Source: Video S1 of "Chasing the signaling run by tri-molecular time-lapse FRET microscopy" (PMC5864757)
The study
The authors use time-lapse FRET microscopy in living cultured cells to follow interactions among three fluorescently tagged proteins after a stimulus. Energy is designed to pass from ECFP to EGFP and then to DsRed when the tagged proteins are very close together.

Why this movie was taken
It is the test condition with all three proteins in wild-type form; separate movies use dominant-negative versions. COS7 monkey kidney fibroblasts transiently express ECFP-IκBα, EGFP-ERK and DsRed-monomer-WWOX and are exposed to IoP (calcium ionophore A23187 plus phorbol myristate acetate). Wide-field fluorescence on an inverted Olympus IX81; ECFP is excited at 440 nm and FRET is read at 592 nm. One panel, no bright field, in false colour: the bar, labelled DeltaF/F [Pixel], runs from black/purple (-1) through blue, cyan and green to yellow/white (64,535). The red box (ROI 1) and green box (ROI 2) are measurement regions. A 50 µm scale label is printed. The small clock at lower left is not reliably readable; the frame interval is not stated.

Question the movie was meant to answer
Does the FRET signal among the three tagged proteins change over time under IoP, and if so when and where?

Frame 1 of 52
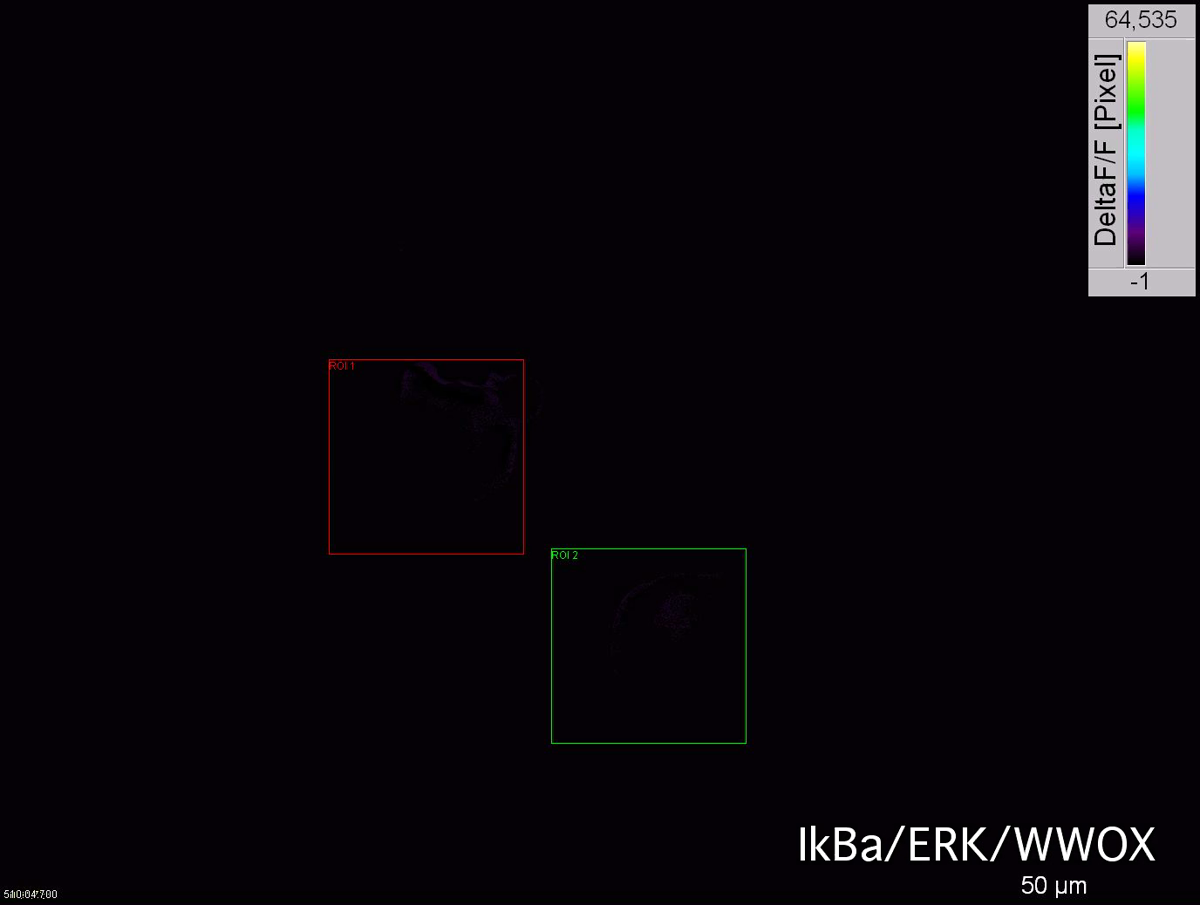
The COS7 fibroblasts in this field carry three tagged proteins that belong to separate pathways. IκBα normally holds NF-κB inactive in the cytoplasm, ERK is the last kinase of the Raf-MEK cascade, and WWOX is a tumour suppressor whose WW domains bind partner proteins. IoP pushes on this network from two sides: the ionophore lets calcium in, and the phorbol ester activates protein kinase C, which in many cells drives ERK and can lead to IκBα phosphorylation. The experiment asks whether the three proteins then assemble, since energy should pass from ECFP through EGFP to DsRed only when the tags lie within nanometres of one another.

At time zero on the movie's clock, which advances about 10 minutes per frame, the cells sit close to their own baseline. The cell in ROI 1 shows a weak, broken signal along its margin, with ΔF/F no higher than about 2, and a strip just inside that margin lies below baseline. A pixel can fall below baseline only if it has some baseline signal, so this border probably gives some three-way readout already. ROI 2 has a thin arc at its edge and a dim central patch, possibly over the nucleus or the thick perinuclear region. These traces could be pre-existing complexes, spectral bleed-through or slight edge movement. ΔF/F reports change, so a low value does not mean that FRET or the proteins are absent, and the frame does not show whether IoP has been added.

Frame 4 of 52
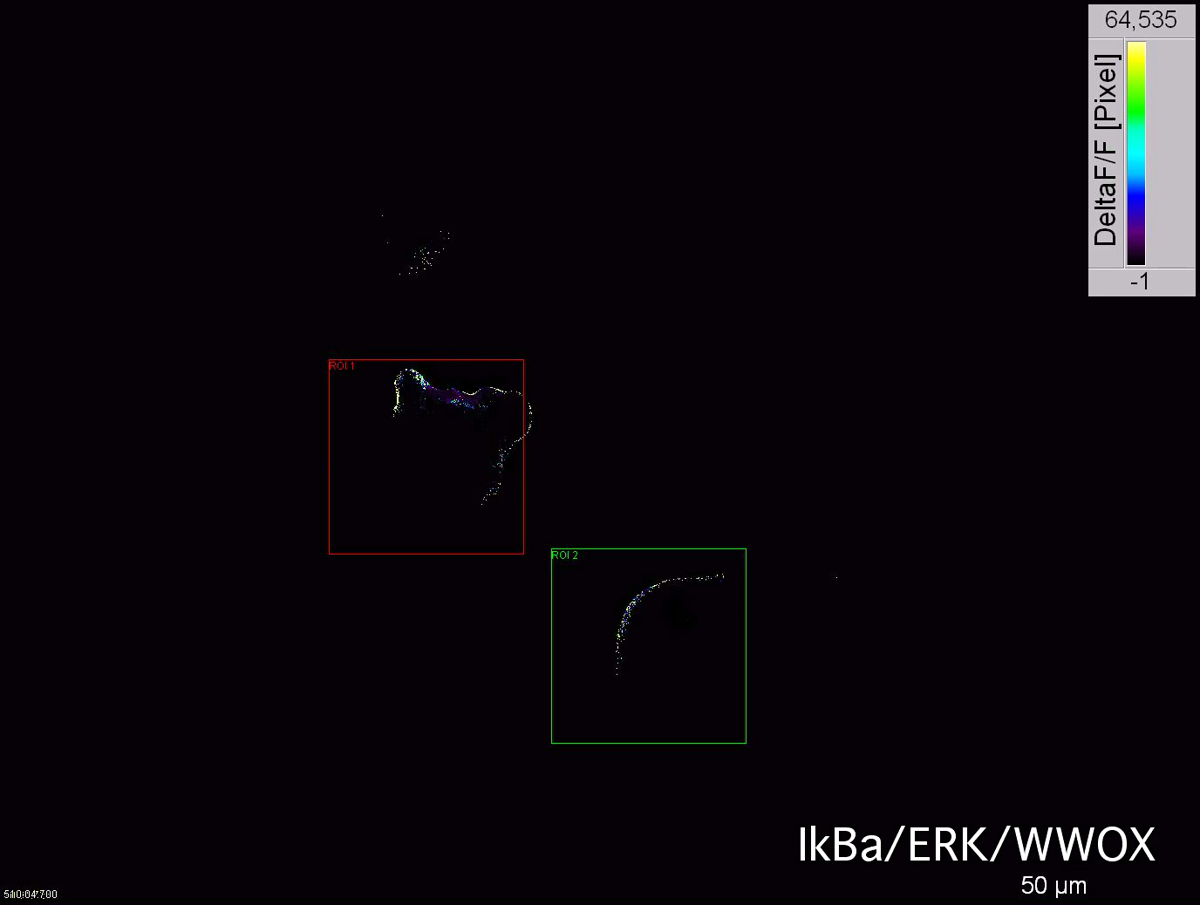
The fibroblasts in both ROIs appear to switch on their FRET readout at the margin in one 10-minute step, but the jump probably comes from the ΔF/F calculation rather than from the cells. Through the first three frames no point rises above a ΔF/F of about 2, the ceiling expected if those frames were averaged to make the baseline. From frame 4 that ceiling is gone, and edge pixels with almost no baseline signal can saturate. The companion movie with dominant-negative WWOX jumps at the same frame. The step is therefore poor evidence that IoP has just arrived or that IκBα, ERK and WWOX have just met.

The ROI 1 cell keeps its marginal band almost where it was one frame ago. It now gives near-maximal points along its upper and right-hand borders and a weaker band just inside the upper one, over pixels that already had baseline signal. The ROI 2 cell lights only one curved edge, and a few scattered points appear in a third spot, perhaps another cell. A small shift or spreading of the cells over dim baseline pixels would be enough to light these edges. Phorbol ester carries PKC to the plasma membrane within 10 minutes in other cells (PMC3978357), so a meeting of the three proteins in the cell cortex is possible, but that is a guess. The faint central patch in ROI 2 has fallen below its starting level, which weakens the idea of a stable perinuclear complex.

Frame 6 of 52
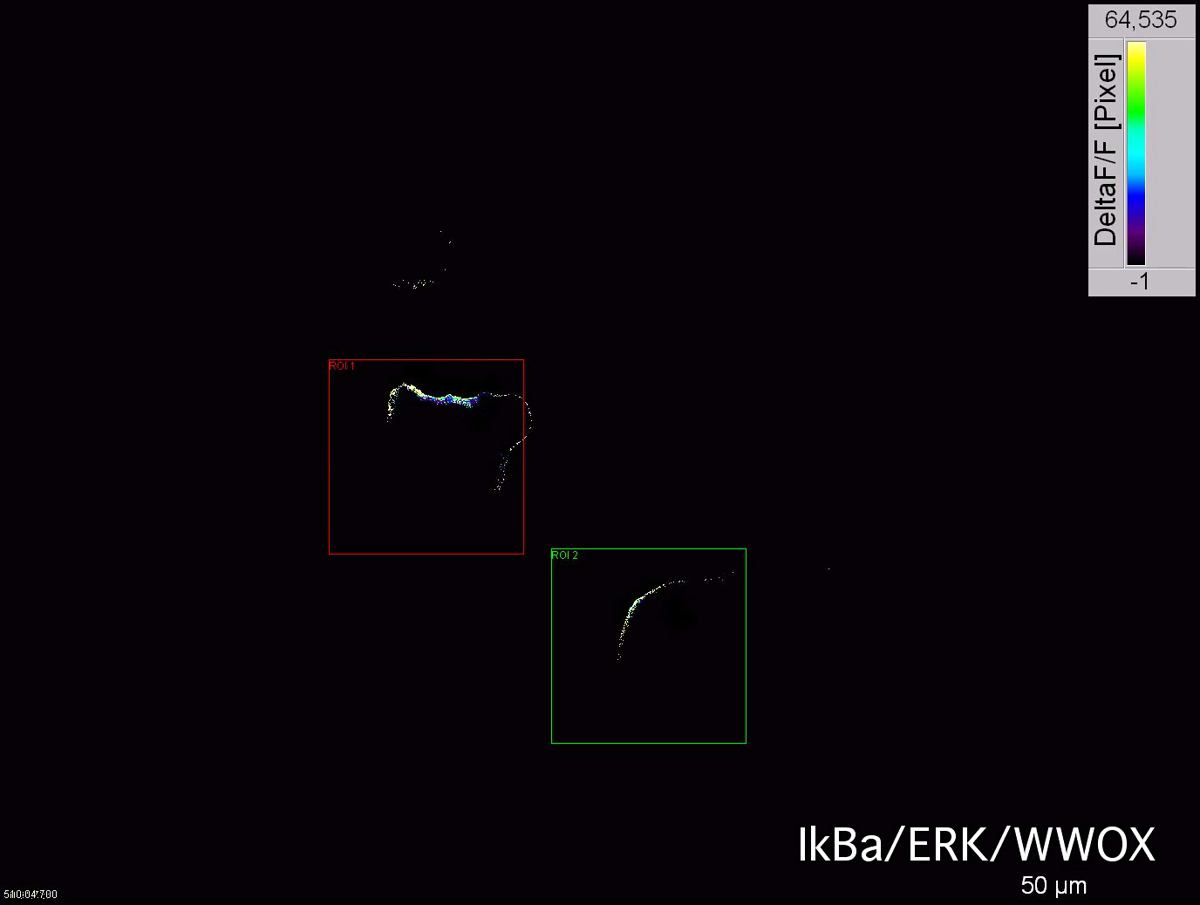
The ROI 1 fibroblast now concentrates its FRET readout into a brighter, narrower band along its upper border. The weak inner band seen two frames ago has risen to mid-to-high values over both steps, so this looks like a build-up rather than flicker. ROI 2 does the same on a smaller scale: the bend of its edge strengthens while both ends thin out. More IκBα, ERK and WWOX may be coming together in the cortex.

The upper corner of the ROI 1 cell also moves step by step toward where the cell body should lie, while its right-hand border stays put, so uniform stage drift does not explain it. The margin is probably retracting. In many cells, raised calcium drives actomyosin contraction, and cytoplasm heaped up at a withdrawing edge would raise ΔF/F without any new binding. For this border, that makes my earlier suggestion of outward spreading less likely. The interiors remain dark, with no sign of spread toward the nucleus.

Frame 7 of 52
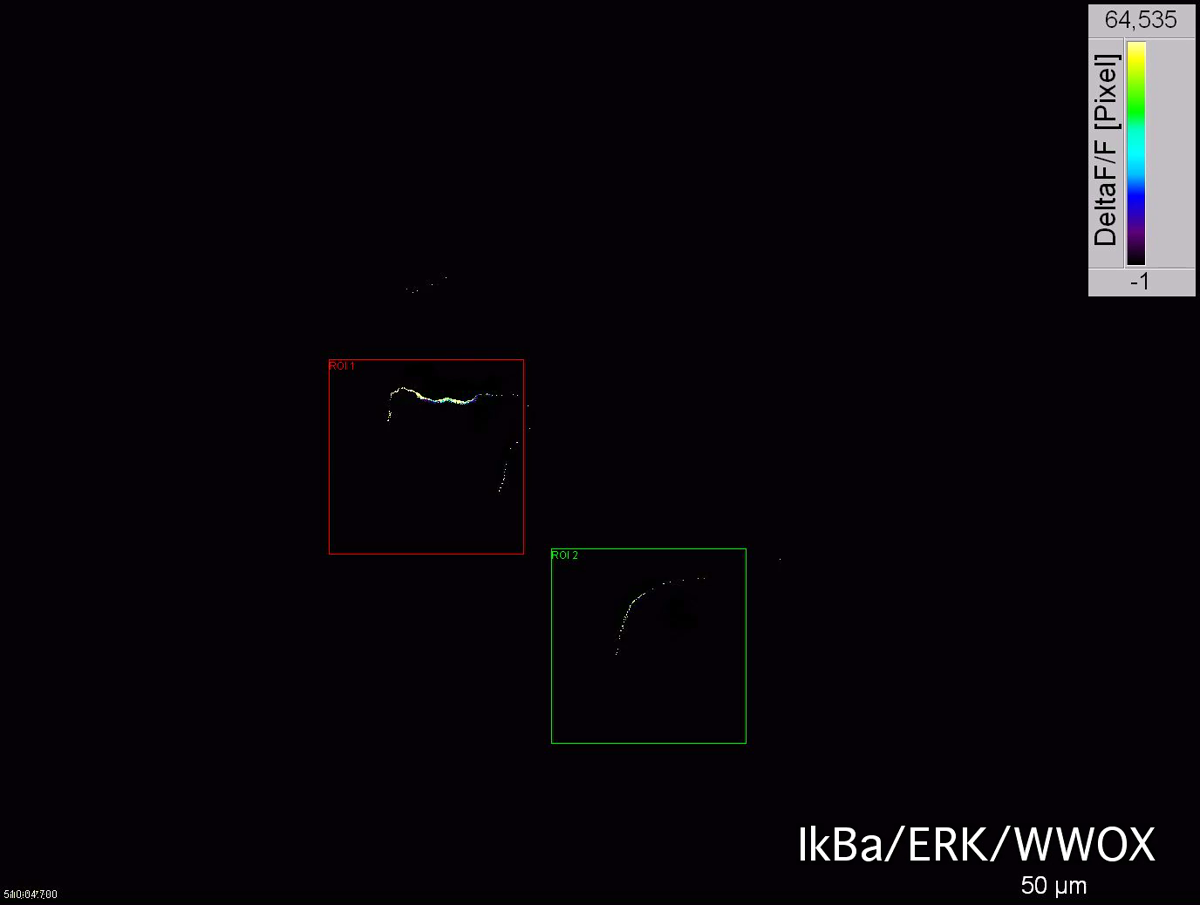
The fibroblasts lose much of their marginal FRET readout in one step, and they do so together. In the ROI 1 cell, most of the weaker inner band is gone and the right-hand border breaks into isolated points. The ROI 2 arc thins along its whole length, and the third patch nearly disappears. Only the middle of the ROI 1 upper border keeps a continuous, near-maximal line, so extent falls more than peak value.

IκBα, ERK and WWOX could be separating after a brief cortical encounter, with complexes lasting longest along that border. However, such a simultaneous fall at separate cells also fits a small return of position or focus toward the baseline image, which would thin every edge crescent. The upper band's outer side moves inward while its inner side does not advance, so my retraction reading is weakened: narrowing could explain the apparent movement. One step cannot distinguish lasting decline from fluctuation. The interiors remain dark.

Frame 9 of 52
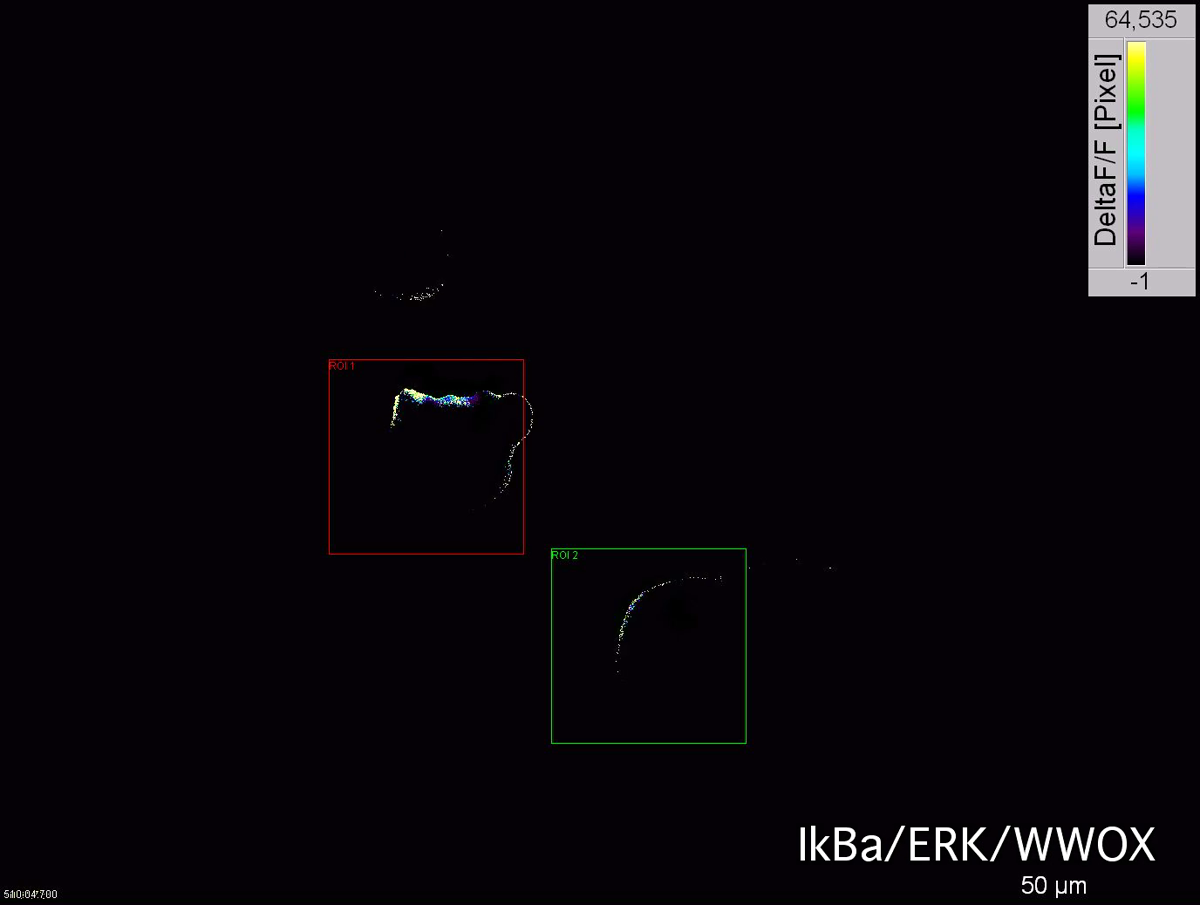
The fibroblasts regain their marginal FRET readout together, and more widely than before. The signal thins slightly further for one step, then rebounds in the next, so the earlier loss was a fluctuation rather than lasting separation of IκBα, ERK and WWOX. In the ROI 1 cell, the upper band thickens inward into a grainy mix of low and near-maximal values, and a nearly continuous line traces the rounded right-hand border. Isolated points already lay along that curve, so the cell has lit an existing edge rather than pushed out a new bulge.

A third cell now shows its lower border as an arc facing the ROI 1 cell. With lit edges facing different ways, my earlier idea of a simple sideways shift becomes less likely. Renewed cortical assembly of the three proteins is possible, but a shared change in focus or intensity would also affect all the cells at once, especially where baseline is dim. The interiors beyond the band remain dark.

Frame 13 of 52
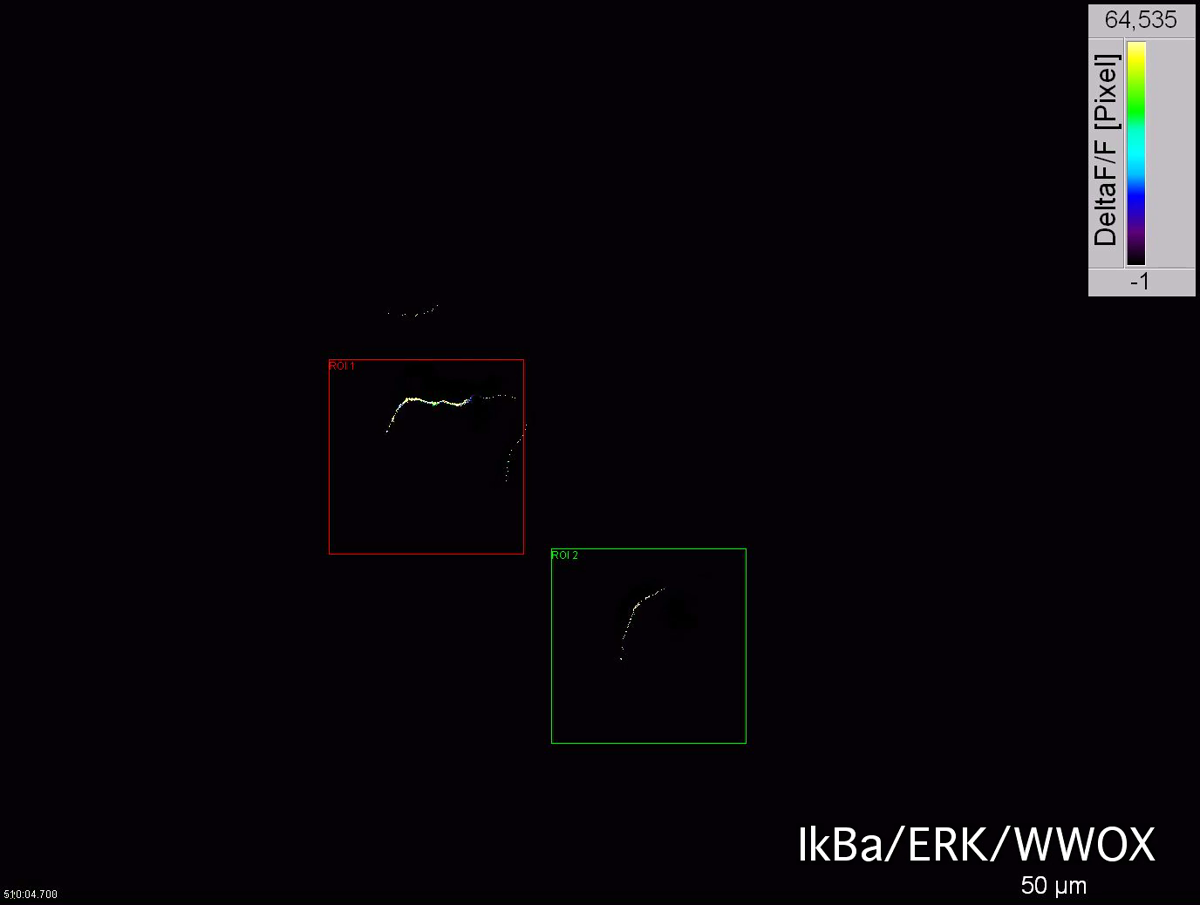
The fibroblasts hold their marginal FRET readout for about three steps and then lose most of it together in one. During the hold, the weaker part of the ROI 1 band and the bend of the ROI 2 arc climb from low to near-maximal values, as closer association of IκBα, ERK and WWOX would predict. Then the ROI 1 band collapses to a thin but still near-maximal line, its rounded right-hand border goes dark, and ROI 2 keeps only a short arc. This second shared collapse resembles the earlier one that reversed, so it more likely reflects focus or intensity than complexes dissolving in every cell at once.

The third cell's border moves steadily toward the ROI 1 cell, whose upper border shifts the same way by less. Drift may therefore contribute, with some real edge movement. My earlier argument against drift was weak, because the ROI 1 right-hand border runs nearly parallel to this motion. The interiors stay dark, giving no sign of nuclear signalling.

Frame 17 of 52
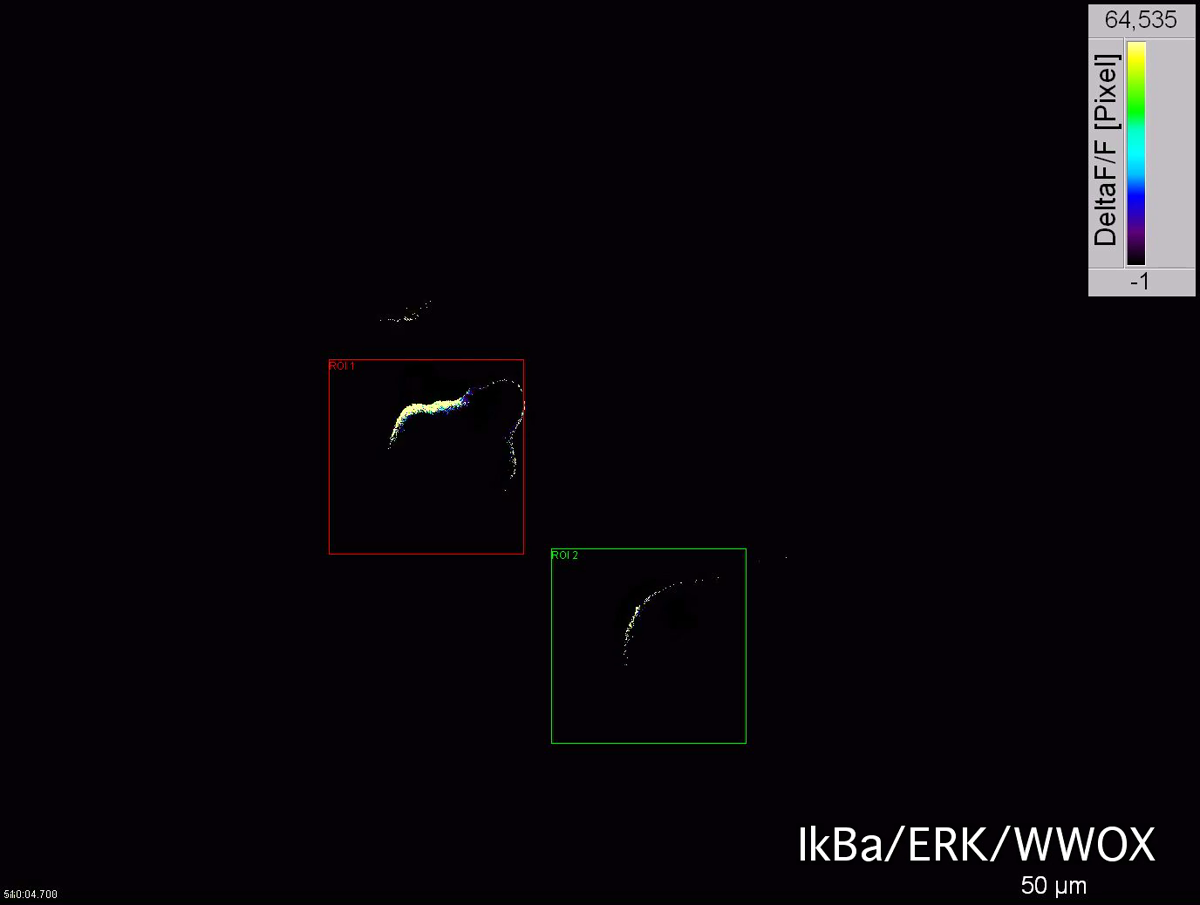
The ROI 1 fibroblast appears to be reshaping its margin while its cortical FRET readout flickers. The strongly lit upper border moves gradually toward the cell body, while the faint shoulder beside it moves outward over the same steps. Rigid drift cannot push one border both ways, so drift now looks a weaker explanation than I proposed. Local actomyosin contraction with protrusion next to it is likely, though the cell turning slightly could look similar.

The upper band thickens, thins, then broadens inward to near-maximal values in the last step. In that step the ROI 2 bend also strengthens modestly and the third cell's border gains points, so the loss just before was reversible, as I suspected, and some shared focus or intensity change probably remains. The much larger gain in ROI 1 suggests a local component: more IκBα, ERK and WWOX associating, or cytoplasm piling up at a retracting edge. The interiors remain dark.

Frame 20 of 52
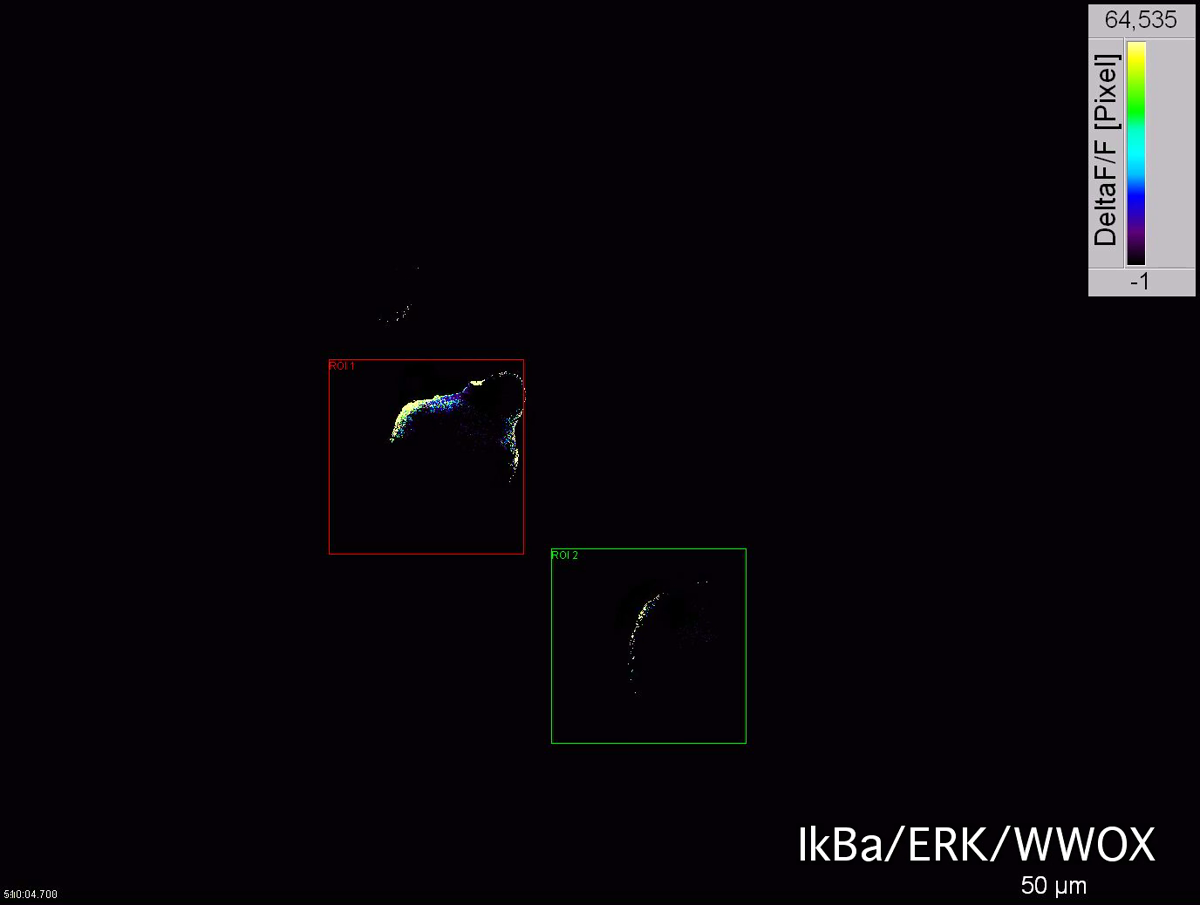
The ROI 1 fibroblast now spreads its FRET readout inward from the margin, the first clear departure from the edge-only pattern. After one quiet 10-minute step, the inner part of the upper band switches abruptly to a broader zone of low-to-mid values, a similar zone opens inside the right-hand border, and faint speckle appears between them. All persist into the next step, and the band's far end and the right-hand border strengthen. Faint interior speckle also appears in ROI 2, so a shared cause, biological or optical, is possible, though the third cell's loss of points argues against uniform brightening.

IκBα, ERK and WWOX may be associating deeper in the cytoplasm, where ΔF/F should be less inflated by edge movement. The new near-maximal patch beside the shoulder is less convincing: the shoulder is still pushing outward, and cytoplasm entering dim baseline pixels would saturate. The adjoining upper border also moves slightly outward, so its retraction has paused or reversed. The dark area beneath the shoulder lies below its starting level and covers ground that carried signal in the opening frames. The cell has therefore probably lost readout there, and the area need not be the nucleus.

